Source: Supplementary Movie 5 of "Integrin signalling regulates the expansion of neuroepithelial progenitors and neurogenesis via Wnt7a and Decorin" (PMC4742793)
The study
The authors electroporate the chick midbrain at embryonic day 2 with a constitutively active human integrin beta-1 (CA*β1), so that some neuroepithelial cells carry it among untargeted neighbours, and test how integrin signalling affects progenitors and neuron production.

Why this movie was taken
It belongs to the live imaging of cell behaviour in the electroporated tissue. Midbrains were taken 24–48 h after electroporation, sectioned by hand, embedded in collagen and imaged at 37 °C on a spinning-disk microscope (×20). Co-electroporated cytoplasmic GFP, shown in grey, fills the targeted cells, including their processes. Single panel; the apical (ventricular) surface should be at the bottom and the basal surface at the top, as in the paper's figure of these recordings. Yellow and cyan arrows mark cells the authors chose to follow. Frames are 5 min apart; no clock or scale bar is seen in the first and last frames.

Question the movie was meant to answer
Where do CA*β1-expressing cells divide relative to the apical surface, and when do divisions occur relative to one another?

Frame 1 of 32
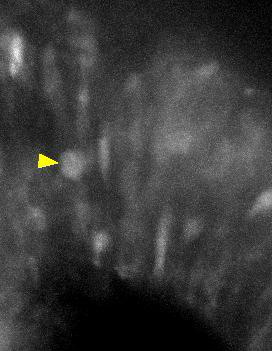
This is the midbrain neuroepithelium, a pseudostratified sheet of progenitors that each span the wall from the ventricle to the basal surface through thin processes. In such epithelia the nucleus normally migrates with the cell cycle: S phase occurs basally, then the nucleus moves apically in G2, where the centrosome is anchored at the apical endfoot, and the cell rounds up and divides at the ventricle. Newborn neurons detach and move basally. Integrin β1 links cells to laminin and other matrix; the constitutively active form signals without needing normal activation, and the experiment asks whether cells carrying it still divide at the apical surface, and when they divide relative to one another.

At the start, most GFP-filled cells keep the slender, radially aligned shape of interphase progenitors or migrating neurons. One cell near the ventricle has a compact body with a short process reaching toward the lumen, as expected of an attached progenitor. The cell the authors marked differs: it is round, with no obvious process, and sits several cell diameters from the dark ventricle. That rounding probably reflects mitotic entry away from the apical surface, but cytoplasmic GFP shows no chromosomes, so a rounded neuron or a dying cell remains possible until it divides.

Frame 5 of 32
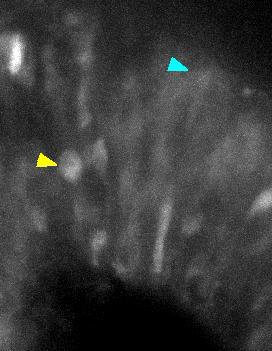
The marked cell stays rounded through these 20 minutes, without moving toward the ventricle or splitting. That persistence fits a progenitor held in early mitosis away from the apical surface, where cortical tension keeps the cell round while the spindle assembles. Its small changes in outline are too slight to call anaphase, and a rounded non-dividing cell is still possible.

A second progenitor may be filling its apical process. The process, which reaches the lumen, goes from about one to about two cell diameters of bright length while its GFP more than doubles; cytoplasm entering ahead of a soma would do this, as would a shift into focus. A compact soma sharpens at mid-wall, in line with this process, at 5 minutes and has dimmed to a streak by 10 minutes, so the two could belong to one cell.

The slender neighbour of the round cell holds a spindle shape for the first 10 minutes, then shortens and broadens. It may be starting to round, or its soma may be moving through the process or the focal plane.

The authors now also mark a cell close to the basal surface, which was oblique, then more compact, and is now too faint to judge. The cell attached near the lumen keeps its apical process, so no division is visible yet.

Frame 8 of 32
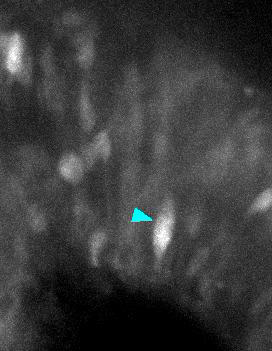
A progenitor appears to be bringing its soma toward the ventricle, the move that normally precedes apical mitosis in G2. The thin process already reaching the lumen tapers apically by 10 minutes, and five minutes later it has swollen into a bright spindle that still tapers apically. It has not rounded.

Where that soma came from is uncertain. The authors' marks imply it is the cell near the basal surface, which shows a compact soma a little farther in at 10 minutes and is gone at 15. That would be about four rounded-cell diameters, half the wall, in one interval. A cell expressing wild-type integrin in the same study covers about 1.5 diameters in its fastest 5 minutes, and in mouse telencephalon apical nuclear migration takes about 96 minutes for 42 µm (PMC11659106). The basal soma is also much fainter than the spindle and lies to one side of the process, with no visible link. A soma entering the focal plane, perhaps one from mid-wall on the same radial line, is at least as likely.

The round cell away from the ventricle becomes more evenly round without splitting, so its earlier lengthening was not anaphase. Its neighbour stays angular, while a faint GFP-filled band persists between them; that could be a process, overlap or a link between sisters. No division is visible yet.

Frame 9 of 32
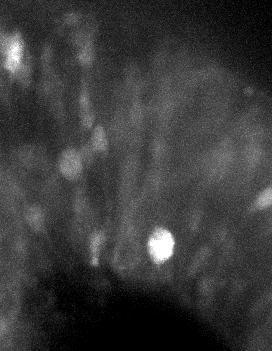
The progenitor that was swelling near the ventricle has now rounded up, most likely entering mitosis. Within five minutes its tapered spindle, almost three times as long as wide, becomes a compact body only about 1.3 times taller than wide and half a cell diameter closer to the lumen, and the apical taper is no longer visible. Rounding this fast fits Cdk1-driven loss of adhesion, a stiffening actomyosin cortex and osmotic swelling, which make room for the spindle. The GFP also brightens sharply, probably because cytoplasm is drawn into a thicker soma, though a shift into focus could contribute. This supports the reading of G2 apical migration, but does not settle whether this soma came from the basal side. A narrow gap separates it from the lumen, so a thin apical attachment may persist unseen.

The round cell farther from the ventricle has still not divided. It looks slightly taller again, within its earlier fluctuations. Its angular neighbour is more compact, and the band between them is fainter, but neither change shows a division.

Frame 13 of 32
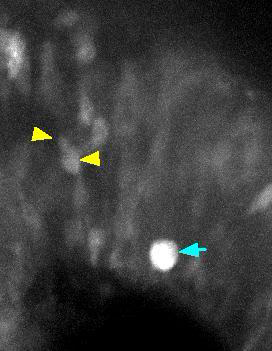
The round cell away from the ventricle is now probably dividing, which would make this the movie's first division and a non-apical one. It stays round for at least 55 minutes, shows only a slight bump on its basal side at the end, then within five minutes becomes an oblique, two-part body. The authors mark both parts, presumably as daughters. Anaphase elongation followed by an actomyosin furrow would act this quickly, with the axis here tilted toward radial. However, no clear gap separates the parts, and the basal one is narrower and fainter, so a cell extending a process is not excluded. A rounded phase this long could mean a slow mitosis.

The progenitor near the ventricle, now marked too, settles a little closer to the lumen and becomes nearly spherical, but has not divided after 20 minutes. This fits prometaphase or metaphase at the normal apical site. Both cells would thus be in mitosis together, at different depths.

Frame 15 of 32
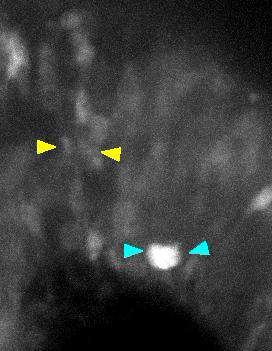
The progenitor at the ventricle is now probably in anaphase or early cytokinesis, about 10 minutes after the non-apical cell first became two-part. Its sphere stretches obliquely within five minutes, then widens parallel to the ventricle, and the authors now mark both ends. Its basal side flattens and dips slightly, as expected if the actomyosin furrow is starting there. In other neuroepithelia the furrow cuts from basal to apical, leaving the midbody near the lumen. This axis would place both daughters at the apical surface, but they are not yet separate, and saturated GFP could hide a deeper furrow.

The non-apical cell spreads and dims, then resolves into two faint bodies with a darker gap. The smaller part keeps its place, while most of the cytoplasm shifts sideways by about a cell diameter toward the neighbouring cell, which is why the pair now lies nearly side by side. Two separated bodies fit a division, but the small one covers only about a third of the mother's area and both are dim. In another CA*β1 recording from this study, a division away from the apical surface leaves two compact daughters of similar size. Here one daughter may be mostly out of focus, or the small body may be a process left behind as the cell moves. The marked timing suggests near-synchrony, but cannot show that one division influenced the other.

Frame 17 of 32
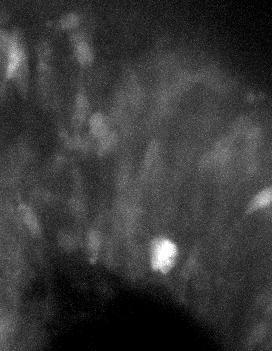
The cell at the ventricle is reshaping, but a completed division is still not visible. Over ten minutes its broad form, parallel to the ventricle, becomes rounder and then clearly taller than wide, with a small notch on its lumen-facing side. If cytokinesis is under way, the daughters may be lengthening radially while pressed together, as newborn neuroepithelial cells do when they regain their elongated shape, or the pair may have turned so that one partly overlies the other. A spindle still rotating before anaphase would also fit. My earlier anaphase call, and the prediction that both daughters would stay at the apical surface, are therefore less secure. Saturated GFP could hide the boundary.

Farther from the lumen, the presumed non-apical daughters no longer stand apart. One merges in outline with the neighbouring cell, which looks brighter and oblique, and a faint GFP-filled band reaches the other. This could be daughters respreading among neighbours, or overlap and focus drift, so the evidence for that division has not grown stronger.

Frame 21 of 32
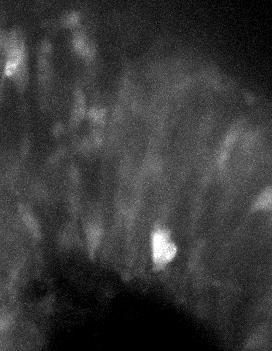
The dividing cell at the ventricle now looks like two daughters lying side by side and beginning to take different shapes. The authors mark its two flanks five minutes into the interval. One side then lengthens radially, tapering basally with a short extension toward the lumen, while the other remains a rounded lobe, and by the end a notch on the basal side and a faint darker line separate them. Cortical relaxation and renewed adhesion after mitosis would let a daughter re-extend like this, probably along an apical attachment. This restores the side-by-side anaphase reading I had weakened at frame 17, although the bodies still touch and abscission cannot be seen. The shape difference may reflect timing or viewing angle, so it does not show different fates.

The authors again mark the presumed non-apical daughters. One settles into a small, faint spot. The other is still merged with the neighbouring cell, its mark on the apical part of the shared mass. By the end this mass has drawn out radially and resolves into a basal and an apical body. The neighbour lay on the basal side when the two first merged, so the apical body is probably the daughter, but they cannot be told apart by brightness or shape. Neither rounds again. Near the lumen, an attached progenitor's soma broadens above its tapering apical process without rounding.

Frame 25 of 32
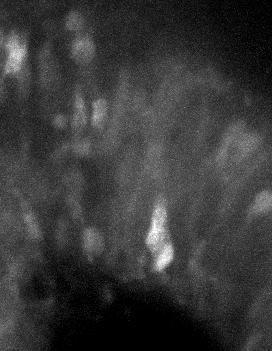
The progenitor that rounded at the ventricle now appears to have produced two daughters, which strengthens the case for an apical division. After 15 minutes as a lobed mass that compacts again, it resolves into two bodies joined or overlapping at a narrow, dimmer waist. One has elongated basally into a tapering process, while the other stays short and oblique beside the lumen. The process was already visible at 10 minutes, faded at 15 and returned, so focus probably varies. It could be a new outgrowth, as in human neuroepithelium, where mitotic cells retract the basal process and both daughters regrow one (PMC5290330), or a thin process kept through mitosis and now refilled. The daughters now differ in depth. Delayed interkinetic movement of one sister could explain this, as could early neuronal departure; fate is not shown.

Farther out, which cell is the second non-apical daughter has become uncertain. The authors now mark the more basal of the two bodies beside the slender cell, although their earlier mark was on the apical one and the original neighbour lay basally. The basal body sharpens into an oval soma; the apical one shifts to lie below the slender cell. Either could be the daughter. The small spot across from them stays compact. The attached progenitor near the lumen has rounded above a short apical process, possibly approaching mitosis. A soma near the basal surface also looks rounder, but neither has divided.

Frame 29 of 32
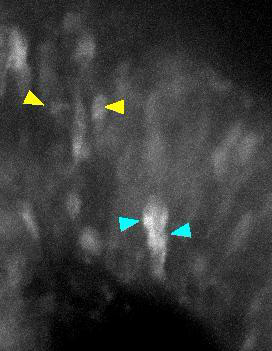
The two daughters of the ventricular division now appear to be leaving the apical surface together, their somata shifting basally while apical processes stay behind. The sister that sat beside the lumen thins within five minutes and draws alongside the other. By 20 minutes the pair forms a fork, with two basal lobes separated by a faint darker line and one taper pointing to the ventricle. Both may keep apical attachments, too close together to resolve. Their difference in depth was therefore brief. This favours staggered interkinetic movement over the early neuronal departure I raised, as in mouse cortex, where sisters usually move their nuclei basally one after the other and the one inheriting the basal process goes faster (PMC4309187). Neither fate is shown here. Somata probably move basally by actomyosin contraction, microtubule motors or crowding from neighbours.

Farther out, the authors mark the oval soma and the small spot, now an irregular trace, as the non-apical daughters; neither rounds again, and the trace may be flattening or leaving focus. The body I could not exclude as a daughter stays just apical to the slender cell between them, then meets its outline, so it looks like a swelling on that cell. It may be a separate soma overlapping it. The attached progenitor near the lumen stays rounded and undivided, so its approach to mitosis remains unconfirmed.

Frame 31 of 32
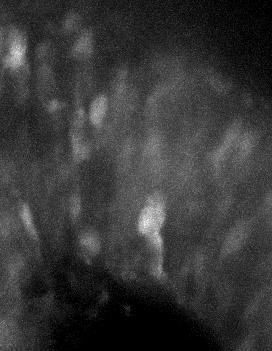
The daughters of the ventricular division are probably continuing their basal shift while keeping hold of the apical surface. Within ten minutes the broad taper below them narrows into a thin process that still reaches the lumen, ending in a slight widening that could be an endfoot, while the cytoplasm gathers in a compact, oblique soma mass. Actomyosin contraction behind the nuclei could squeeze contents basally in this way. The basal edge itself moves little, so this is more reshaping than travel. The fork and the line between the sisters have gone, probably because one now overlies the other, so I can no longer confirm that both retain attachments.

The two bodies the authors mark as non-apical daughters stay apart, one a clear oval soma, the other again a small compact spot. Its return makes lost focus likelier than flattening, and neither rounds for another mitosis. The spot remains far smaller than the cell that rounded, and the oval soma could be the original neighbour. The attached progenitor near the lumen remains undivided. The recording thus supports one apical division and, less securely, one non-apical division close in time, without showing that one triggered the other.

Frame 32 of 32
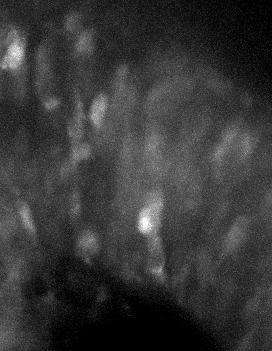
The two daughters of the ventricular division probably still lie together with at least one apical attachment, and their outlines are partly distinguishable again. Within five minutes the single oblique soma mass becomes a compact, bright body beside a dimmer, longer one that extends basally and appears to line up with the process to the lumen. This fits one sister overlying the other, though one cell with unevenly distributed cytoplasm would look similar. The apical process is now broader and dimmer, with a bright tip that is probably an endfoot. The narrowing I linked to contraction at frame 31 therefore did not persist, and may have been a change of focus.

The swelling on the slender neighbour now looks like a distinct small soma with its own faint process, favouring overlap; it could still be a daughter of the non-apical division. The two bodies marked as those daughters are otherwise unchanged. The rounded progenitor near the lumen ends the recording undivided, so its entry into mitosis was never confirmed.

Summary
The midbrain neuroepithelium renews itself through progenitors that span its wall. They normally bring their nuclei to the ventricle, round up, divide there and send the daughter somata basally again. In this movie, one GFP-filled progenitor follows that cycle. Its apical process fills over the first 20 min, its soma appears near the lumen as a tapering spindle by about 35 min, and it rounds by 40 min. Where the soma came from is not settled: the basal cell the authors mark would have to cross half the wall in 5 min. It probably enters anaphase at 65–70 min, and by 100–120 min it looks like two daughters. From 120 to 140 min both somata shift basally, with at least one process still reaching the ventricle at the end (155 min).

A second cell, already round at the start, stays several cell diameters from the lumen. It becomes two-part at about 60 min and, by 70 min, two faint bodies. This is probably a non-apical division, as the authors' marks imply, but one body stays small and the other merges with a neighbour, so the second daughter cannot be followed with certainty. Another attached progenitor rounds near the lumen by 120 min but never visibly divides.

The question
The movie answers this partly. It supports one division at the apical surface (rounding at frame 9, elongation at frames 14–15, two bodies at frames 21 and 25) and, less securely, one away from it (round in frames 1–12, two-part at frame 13, two bodies at frame 15). The two begin to divide about 5–10 min apart, so both cells are probably in mitosis together. The weak points are the non-apical cytokinesis, the changing position of the authors' mark between frames 18 and 22, and the ambiguous apical shape at frame 17. Another CA*β1 recording from the study shows a clearer sub-apical division into two similar daughters, so such divisions do occur. Two events here cannot show that CA*β1 shifts division depth or synchronises divisions. That needs many divisions, control electroporations and a test against chance timing.

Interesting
First, the non-apical cell stays round for at least 55 min before splitting, against about 25 min for the apical one. A marked cell in the wild-type integrin recording stays round about 35–40 min at the apical side, so 25 min is not a fixed norm, and the contrast may be smaller than it looks. Spindle assembly may be slower away from the apical surface, or the cell may have rounded before mitosis. H2B and centrosome reporters would time mitosis directly.

Second, the bodies marked as non-apical daughters lie apart on either side of a slender cell, whereas the ventricular sisters stay together. Lacking a shared apical anchorage might let sisters disperse and neighbours intercalate. I am unsure, because the larger body may be the original neighbour and the smaller one has only about a quarter of the mother's area. Membrane labelling with z-stacks and a junction marker would test it.

Third, the ventricular sisters differ in shape and depth at 120 min, then draw level by 140 min. This could mean staggered basal movement, as in mouse cortex, where sisters usually leave in sequence and the one inheriting the basal process goes faster (PMC4309187). Human neuroepithelial cells instead regrow the process in both daughters (PMC5290330). I am moderately sure of the brief difference, and unsure of its cause. Membrane-GFP imaging, followed by staining the sisters for Sox2 and HuC/D, would relate it to process inheritance and fate.

